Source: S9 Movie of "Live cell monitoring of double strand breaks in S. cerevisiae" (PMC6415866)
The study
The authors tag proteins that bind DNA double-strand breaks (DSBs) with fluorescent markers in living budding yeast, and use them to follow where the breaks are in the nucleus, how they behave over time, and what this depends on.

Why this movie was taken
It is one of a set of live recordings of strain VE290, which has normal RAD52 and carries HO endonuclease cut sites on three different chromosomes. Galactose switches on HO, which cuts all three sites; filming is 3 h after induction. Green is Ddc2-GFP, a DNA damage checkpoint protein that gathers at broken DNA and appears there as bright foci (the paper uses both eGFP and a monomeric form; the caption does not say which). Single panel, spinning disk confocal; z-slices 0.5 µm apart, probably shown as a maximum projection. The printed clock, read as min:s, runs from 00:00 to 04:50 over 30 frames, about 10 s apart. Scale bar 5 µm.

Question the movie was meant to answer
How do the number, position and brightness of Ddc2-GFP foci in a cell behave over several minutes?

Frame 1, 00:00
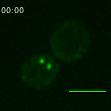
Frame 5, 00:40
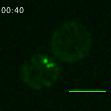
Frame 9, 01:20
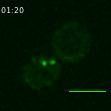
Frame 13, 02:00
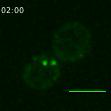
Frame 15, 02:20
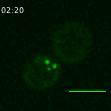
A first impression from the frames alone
The pair of breaks may swing back and forth slowly, with a cycle of roughly 2.5 minutes. Seen: judged by eye from the sheets, the line joining the foci tilts about +30 to +40 degrees at 00:00-00:50, swings to about -15 to -20 degrees at 01:30-02:10, returns to about +30 to +40 degrees by 03:00-03:10, falls to about -5 degrees by 04:20-04:30 and is rising again at 04:50. The notes describe step-by-step reversals but no slow rhythm. The largest step is about 45 degrees, between 02:10 and 02:20. Inference: this could be a nucleus rocked by cytoplasmic microtubules and dynein. Established: a preanaphase yeast nucleus near the neck can be moved by microtubule motors, and checkpoint arrest holds cells at that stage. Fewer than two cycles are recorded, so a random walk with slow memory remains possible.

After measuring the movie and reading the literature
Two DNA breaks tilt back and forth
In one arrested yeast cell the line joining two bright DNA-break spots swung through about 60 degrees and back within five minutes, but fewer than two cycles were filmed and none of four other cells showed the same cycle, so a regular rhythm is unproven and its cause untested.

Two things must be said first. The tests that would show a rhythm and its cause (long tracks, a nuclear or spindle-pole marker, microtubule removal) cannot be run on these files, and the cycle was absent from four of four other same-strain cells that could be measured.

Three chromosomes are cut in this arrested yeast cell, and two bright Ddc2 spots, with a dimmer third, lie beside a spot-free cell body, probably its large bud. The first reader said the line joining the bright pair swings with a cycle near 2.5 minutes.

The tilt is real in this one cell. Fitted positions put it at +26 to +36 degrees for the first minute, -6 to -23 mostly between 01:20 and 02:10, +40 at 03:10, about -7 at 04:20 and +11 at the end. Fit error is below one degree and the axis between the two cells turned only about one degree, so neither jitter nor a rotating cell explains it. The by-eye account is right apart from an interruption at 02:00.

The rhythm is less secure. A 155 s sinusoid explains 75% of the variance; random walks with memory match this in 0.5-2% of simulations and a likelihood test is stricter. Against it, fewer than two cycles were filmed, the second is smaller, the feature was chosen after looking, a second-order oscillator model was no better than a first-order one, and a sinusoid fitted to the first half predicts the second half's size poorly. Among the other cells, S4 holds its angle to one degree, while S8, S10 and S11 wander (SD 18-34 degrees) with no 150 s peak; S10 and S11 were tracked roughly. Large reorientation was thus seen in three of those four, the cycle in none.

Does the nucleus rock? At two large steps the third spot turns with the pair (46 and 60 degrees; -27 and -21). In the other six scored frame pairs agreement is weak or opposite, in frames 3-6 the third spot turns about 34 degrees while the pair barely moves, and the two bright spots' steps are nearly uncorrelated. A mixture of nuclear turning and independent chromatin motion is inference only.

The source paper places this movie among its dynamic cells and reports that nocodazole left focus counts and stable/dynamic fractions unchanged. That weakens motor-driven rocking without excluding it, because no angle was measured. Related work describes random pivoting of astral microtubules and oscillating damage-induced nuclear microtubules. Two older papers on nuclear movement were unavailable.

Verdict: the swing is confirmed in one cell; a stable oscillator is unproven and unlikely; the cause cannot be told.

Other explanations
1. Whole-nucleus rocking by cytoplasmic microtubules and motors. Untested: no marker, no perturbation. For: the nucleus lies beside the foci-free cell body that is probably its bud (inferred); the third dim focus turns with the pair at the two largest steps for which it could be scored (pair +46, third +60; pair -27, third -21; Spearman 0.63, p 0.017, n 14 frames), as a rigid turn would. Against: in the other 6 of 8 scored frame pairs the co-turning is weak or opposite (pair/third +5/+9, -2/+10, +2/+14, -3/+7, +6/+10, +10/0); in frames 3-6 the third focus turns about 34 deg while the pair stays within 6; A and B displacements are nearly uncorrelated (r 0.27 in x, -0.20 in y); separation is mostly 7-11.6 px. The third focus's angle is measured from the pair's midpoint, so the correlation is partly built in. Some rigid rotation about 45%; periodic motor-driven rocking about 8%.
2. Independent chromatin motion of separate foci. For: changing separation, splitting and merging, low A-B correlation. Against: co-turning at those two steps. About 45% as main contributor.
3. Artefact. Cell rotation excluded (about 1 deg). Identity exchange would give a 180 deg jump, none seen. Partner splitting distorts angle by up to about 12 deg in frames 3-6. Foreshortening of a 3D turn, or motion during z-stack acquisition, could exaggerate single steps. Under 5% for the whole pattern.
4. A true oscillation, of any cause, in some cells: about 12%; not excluded by one positive and four negative cells.

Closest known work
Nearest: PMC6415866 (source, opened), the same movie and strain. It reports dynamic foci and no effect of nocodazole on the stable/dynamic class. Left as new: only a measured tilt series in one cell; no mechanism and no established rhythm.
PMC3983083 (opened, passages): astral microtubules pivot around the yeast spindle pole with mean squared angular displacement linear in time, i.e. random; dynein then pulls the spindle. Same: angular motion in budding yeast mitosis. Differs: microtubule angle, not breaks, no DNA damage.
PMC6028458 (opened, passages): damage-induced intranuclear microtubule filaments oscillate and carry damaged DNA. Same: an oscillating nuclear structure with damage. Differs: movement along filaments, no pair tilt; a microtubule role that the source paper's nocodazole result does not support in its own system.
PMC5869915 (opened, passages): review of models in which cytoplasmic microtubules poke the nucleus and move breaks; no rhythm in the passages read.
PMC6080947, PMC5584168 (abstracts only): dynein and Num1 or She1 in yeast spindle movement.
PMC2174570 and PMC15049 (from the PMC3983083 reference list; nuclear movement by microtubules, dynamic spindle positioning): tried, not in the collection, unread; they may well describe similar nuclear motion. Nine searches found no report of a 2-3 min tilt of break foci.

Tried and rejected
Cell rotation as the cause (axis turns ~1 deg). Repeated frames. AR(2) oscillator model: not better than AR(1). The first tracker for other movies printed nothing and was replaced by a faster one. S10 used a simple peak tracker and S11's foci are merged and bright, so their angles are rough; S8's pair changes at frame 11 when a third spot separates. S1 could not be used as a pair control. The sensitivity check used S9's length and noise, not each other movie's. No nocodazole movie is supplied, so the microtubule test could not be run.

